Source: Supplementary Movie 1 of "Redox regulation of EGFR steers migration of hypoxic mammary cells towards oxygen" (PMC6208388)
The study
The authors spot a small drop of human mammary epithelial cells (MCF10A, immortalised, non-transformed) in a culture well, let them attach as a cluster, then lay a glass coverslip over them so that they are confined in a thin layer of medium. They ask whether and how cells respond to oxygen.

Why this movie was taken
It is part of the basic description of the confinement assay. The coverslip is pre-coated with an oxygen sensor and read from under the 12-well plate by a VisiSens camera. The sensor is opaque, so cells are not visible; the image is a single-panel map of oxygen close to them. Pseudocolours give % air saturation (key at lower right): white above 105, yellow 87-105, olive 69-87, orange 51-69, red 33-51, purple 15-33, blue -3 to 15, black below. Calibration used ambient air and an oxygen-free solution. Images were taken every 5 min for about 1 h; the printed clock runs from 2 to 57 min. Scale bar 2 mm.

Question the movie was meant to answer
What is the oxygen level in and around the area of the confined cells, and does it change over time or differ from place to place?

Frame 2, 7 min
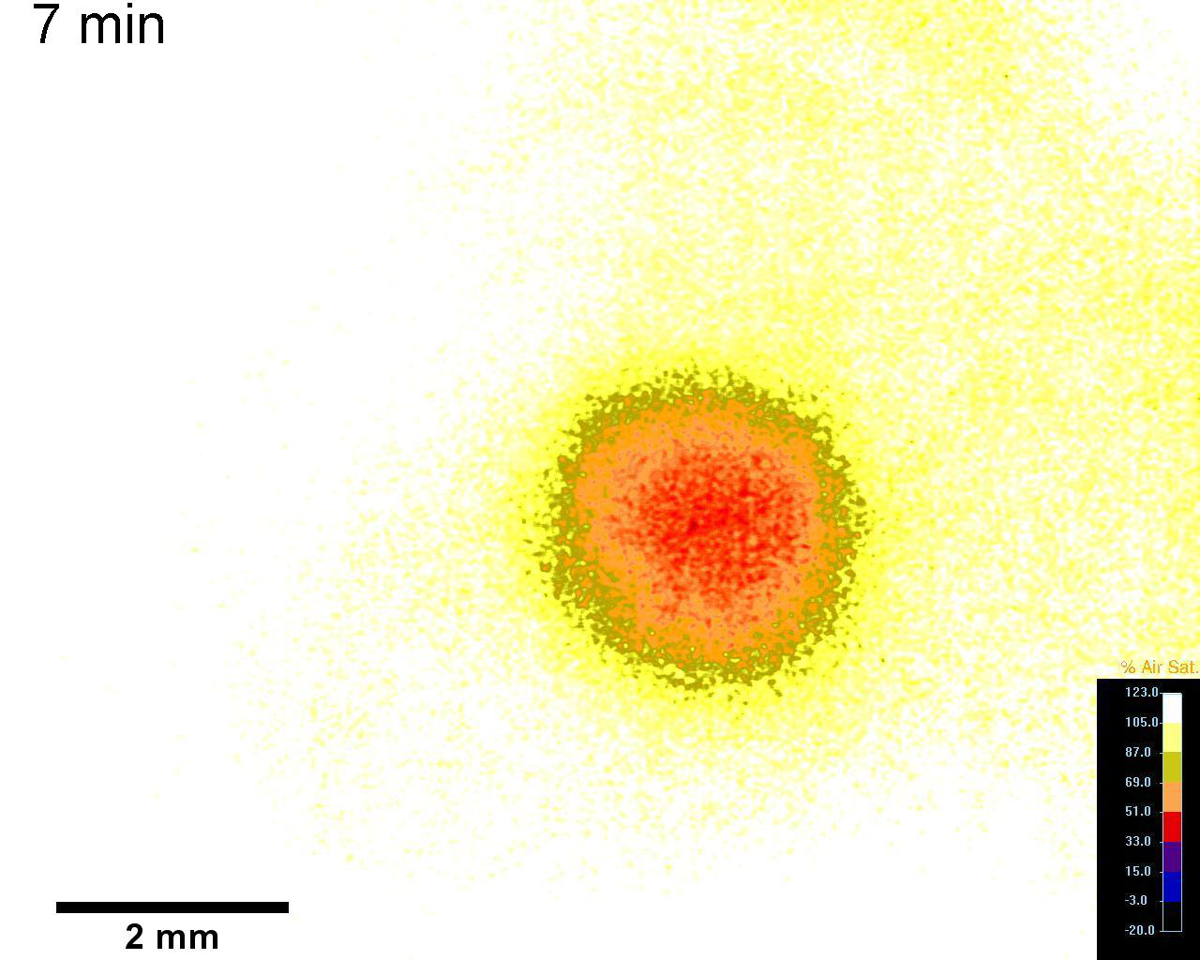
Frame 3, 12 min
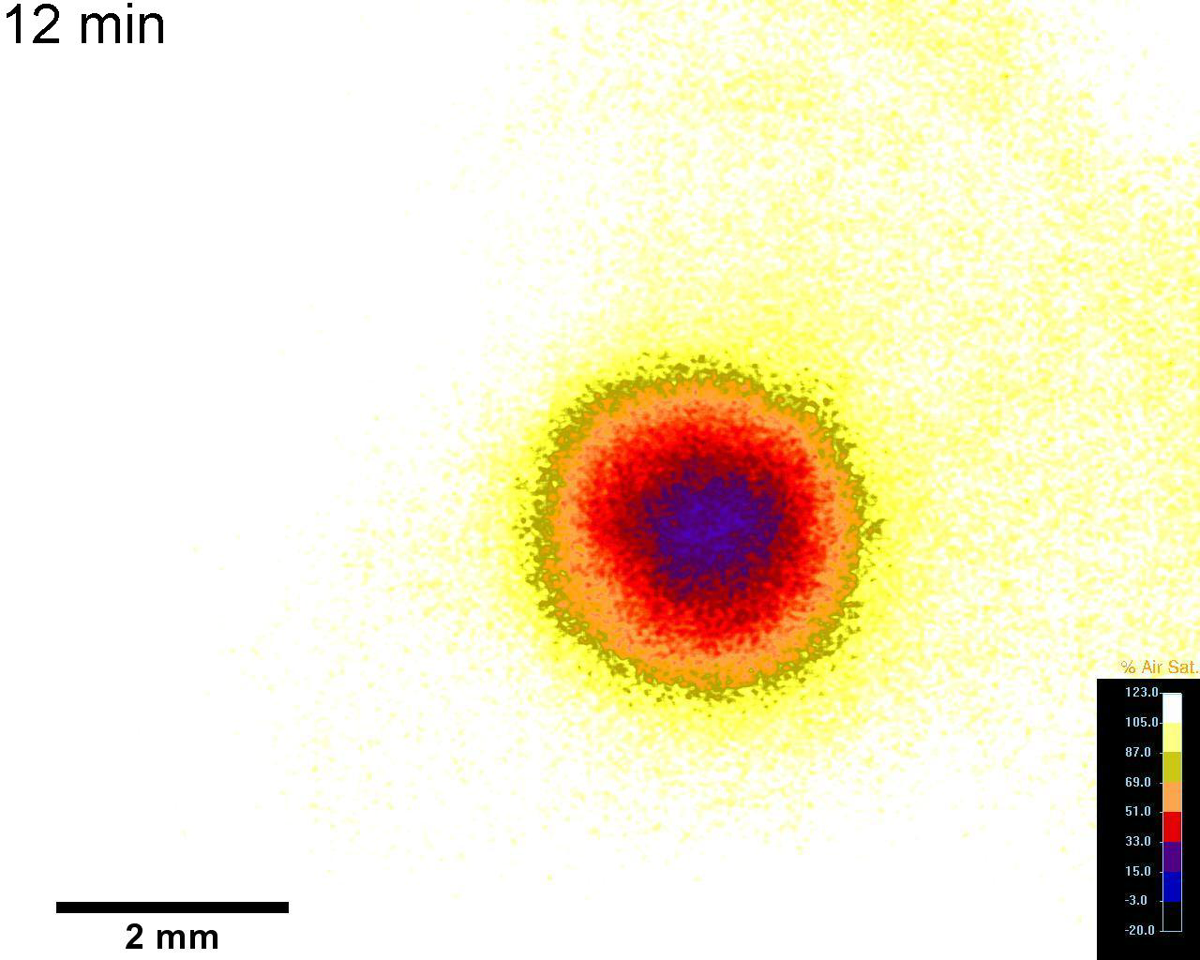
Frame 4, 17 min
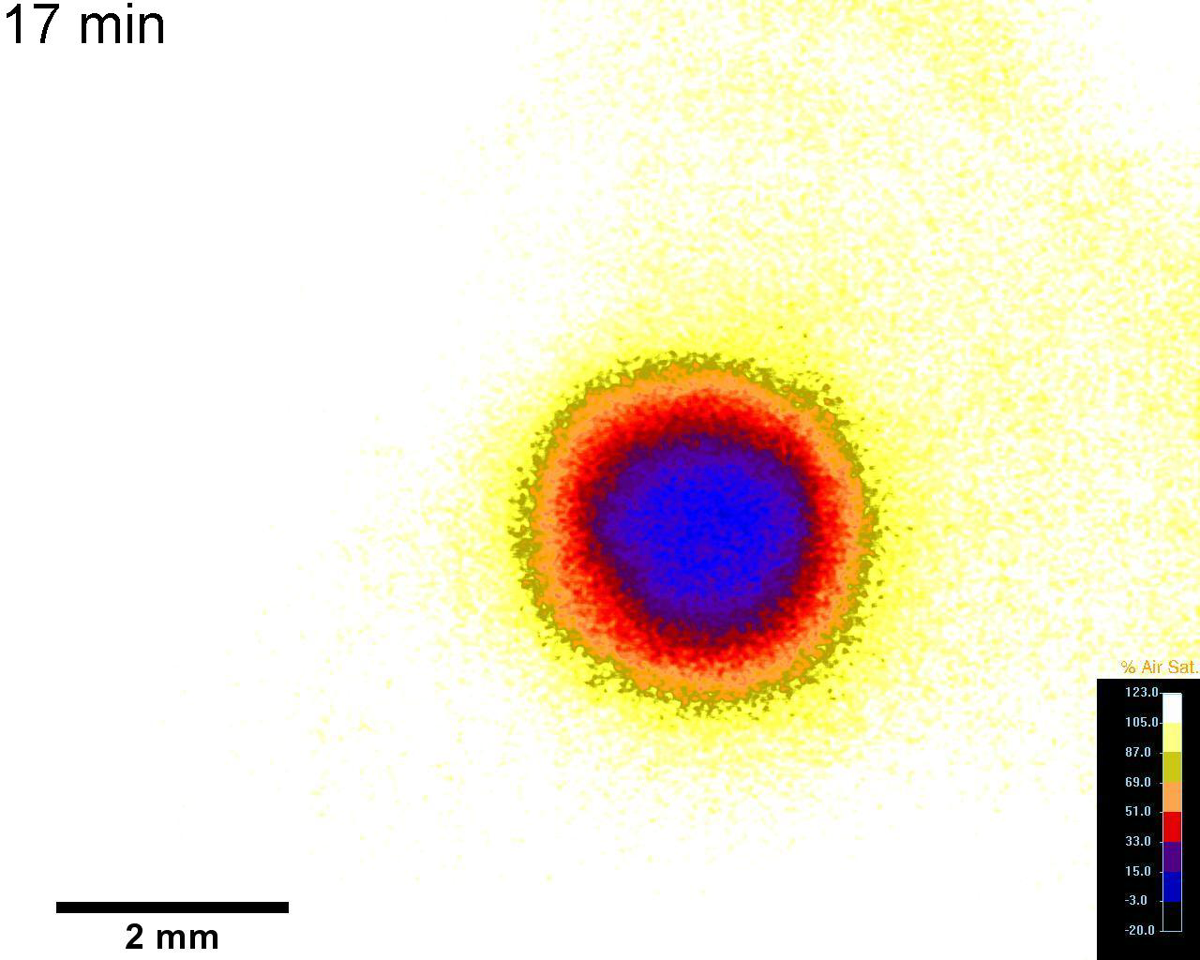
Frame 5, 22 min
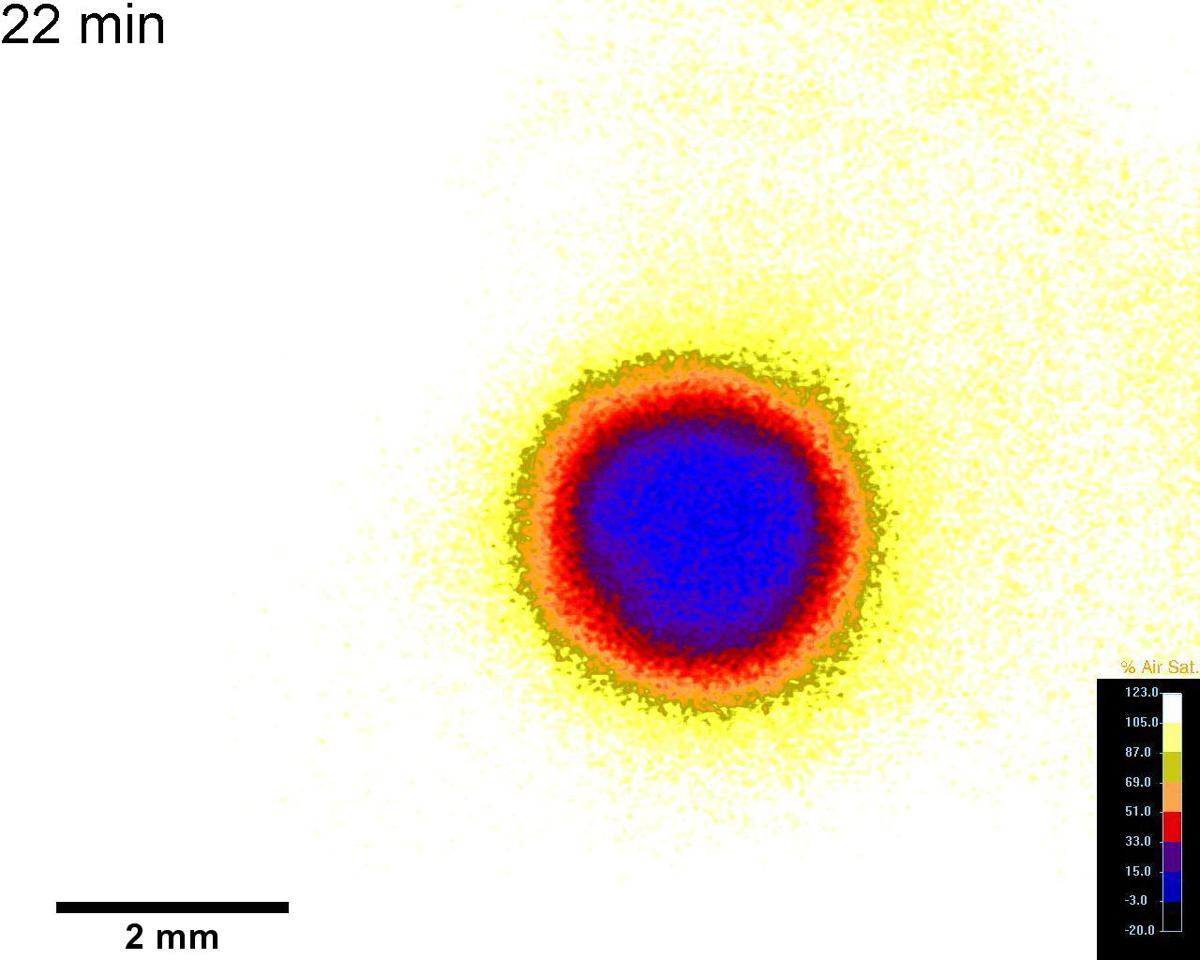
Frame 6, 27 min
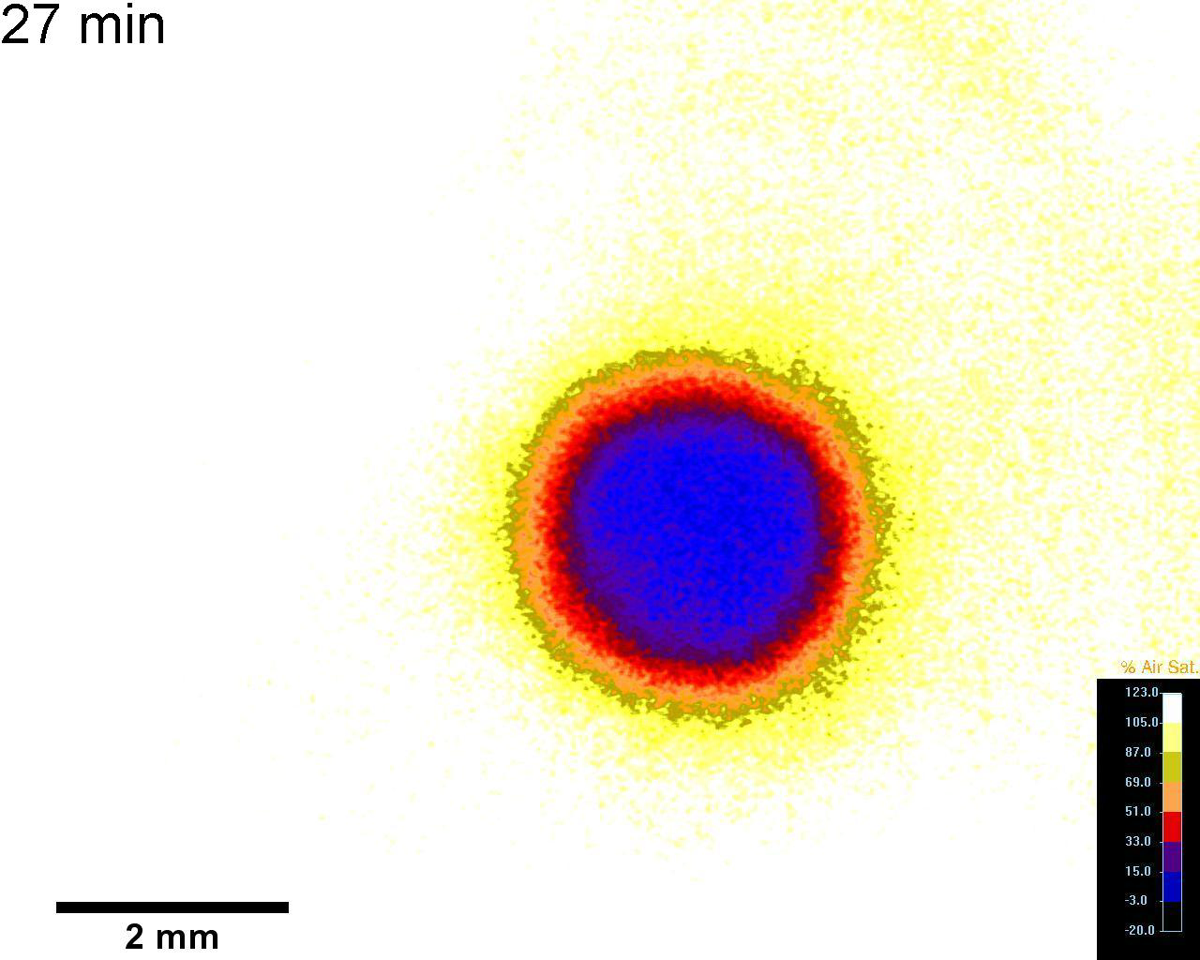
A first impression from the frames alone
The edge gradient implies about eight times more inward oxygen flux than the early fall rate says the cells consume. Seen: the centre falls about one 18% band per 5 min (about 3.6% per min) between 2 and 17 min. At 57 min oxygen rises from 33% to 87% over about 0.4 mm at a radius of about 1.4 mm. Inference: with oxygen diffusivity in water of about 0.0025 mm2/s, that slope would deliver about 2 x D x slope / radius, or 25-30% air saturation per min averaged over the disc. The slope at 17 min gives a similar value, although the centre was then still falling. Layer thickness cancels in this comparison, so an unknown gap height cannot explain it. Respiration should not rise as oxygen runs out, so water diffusion alone should have refilled the patch. One immobile store would fix both sides: if the plastic or sensor beside the medium held several times as much oxygen as the medium, it would slow the fall, hide most of the respiration and reduce effective lateral diffusion. True respiration would then be several-fold higher than the fall rate suggests. Alternatives are hindered diffusion in the gap or coverslip contact around the cluster. This is separate from the front-speed mismatch in the summary and points to the same cause.

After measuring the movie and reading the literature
Oxygen in culture plastic may hide cell respiration
In one oxygen movie of cells under a coverslip, oxygen falls more than ten times more slowly than the cells' separately measured breathing predicts for a 10-20 micrometre layer, and oxygen stored in the plastic dish would explain this, though nobody has tested it here.

First, what could not be tested. There is one oxygen movie of one cluster, no glass-bottom control, no recorded time of covering, and no gap measurement under the sensor coverslip. The mechanism is therefore inference; the mismatch is what is seen.

A spot of breast epithelial cells under a coverslip should exhaust a 10-20 um film almost at once. The paper's respirometry gives about 10 fmol oxygen per cell per minute (Fig. 2b). Four to eight thousand cells in a 1.4 mm spot (another cluster, Movie 2) would empty that film in well under a minute. In the movie, the centre goes from about 60% to 13% over fifteen minutes, 3.3% per minute. It had already dropped before the first frame, perhaps at 12% per minute, so the early rate the reader used is not the true start; even so the gap to respirometry is more than tenfold.

The steep rim is confirmed: 33% to 87% in 0.49 mm around 1.6 mm radius. Water diffusion down it would refill the disc at 18-26% per minute, several times the visible fall. The stronger claim, that a store-free budget is violated because apparent respiration rises while oxygen falls, holds at 2 of 5 radii only, those near the rim; at 1.0 and 1.2 mm it is not clear.

Fits give better evidence. Water-only models miss badly (rms 12-20). Three alternatives do far better. A polystyrene-like slab, untuned, gives rms 1.27 and needs respiration within 1.5-3 fold of the measured budget. An instant store fits slightly better (1.09), but only if covering happened about 8 min before the clock; otherwise 2.8. Hindered diffusion gives 2.0-2.8 and needs 40-80 times less respiration than measured. The slab also has misses: outer contours at 2 and 7 min are off by 0.15 mm, it wants an unrealistically sharp cluster edge, and its strength is not fixed by the data.

So the reader's interpretation is partly supported: a store is favoured over hindered diffusion, by respirometry more than by the movie; a slow, diffusion-limited store is favoured over a simple one, conditional on the start time; plastic as the store is likely but unproven.

The source paper shows gradient, gap and respiration but, in the passages and Figs 1-2 that I read, does not compare them. Oxygen release from polystyrene is an old warning, and the Dictyostelium study of the same assay already models a steady leak through the plate. What remains new is the quantitative application to this assay's timing: a new case of a known kind. Glass-bottom wells with known spacers would decide it.

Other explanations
(a) Hindered lateral diffusion or contact, no store: 10%. In the movie alone it is the same equation as an instant store; D falls to about 0.004-0.005 mm2/min, 30-40 times below water. FOR: rms 1.98 with free start. AGAINST: rms 2.8 with start capped at 2.5 min before the clock; in 15 um it needs about 0.17 pmol/min/mm2, 40-80 times below the OCR budget. (b) Instant store such as the sensor coating alone: 15%. FOR: best fit of all, rms 1.09, slightly better than the slab. AGAINST: only with start about 8 min before the clock; capped, rms 2.8; needs about 0.4-0.6 mm water-equivalent, much for a thin film (inference). The confinement time before clock 2 min is not recorded, so this rests on an assumption. (c) Coverslip 1-2 mm high: 5%. FOR: explains the slow fall. AGAINST: water diffusion then erases the rim; confocal shows 7-10 um, but without the sensor coating. (d) Sensor lag, colour compression, calibration: 5%. FOR: start unseen, floor not zero. AGAINST: blur cannot steepen a rim. (e) Lower respiration during imaging (temperature not stated): would narrow the OCR gap 2-3 fold, cannot close tens-fold (inference), and does not alter the fit failure. (f) Steady floor leak alone: not fitted; estimated under 1 pmol/min/mm2. (g) other, 5%.

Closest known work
Nearest: PMC8378850 (opened), same assay with Dictyostelium; its model includes a steady leak through the polystyrene bottom, flux D*C/e. No transient storage or fall-versus-rim comparison in passages read. PMC7295868 (opened): polystyrene contains significant oxygen released during incubation that weakens hypoxia, citing Gray 1953 and Chapman 1969/1970 (not opened); no coverslip spot or oxygen map. PMC9667613 (opened): same group's assay, VisiSens at 0, 5, 10 min; no budget seen. PMC7769172 (opened): coverslip gradient and HIF ring; no plastic store found. PMC6037982 (opened): PDMS versus glass. PMC12557035 (opened) cites Gerencser 2009 (PMC2727168, not in the open collection) for oxygen ingress correction. Left as new: only the quantitative application of a known plastic store to the timing of this assay.

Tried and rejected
Water-only at 15 and 300 um; free lateral D; lumped store 0.2-1.5 mm; slab with S 0.3-14 and gaps 10-300 um. The first slab fit without a centre-dense profile was poor (rms 2.51); adding one freedom for density improved both slab and rivals. D = 0.05 mm2/min gave rms 6.1, D = 0.015 gave 3.1, so moderate hindrance is not as bad as pure water. Square-root fall started 2 min before the clock fits four centre points within about 3%, but with start time free this is weak. The store-free balance was first read at R 1.4 only; over five radii it rises clearly at two. Nuclei were not counted; density rests on 4,000 seeded cells and a different cluster's radius.

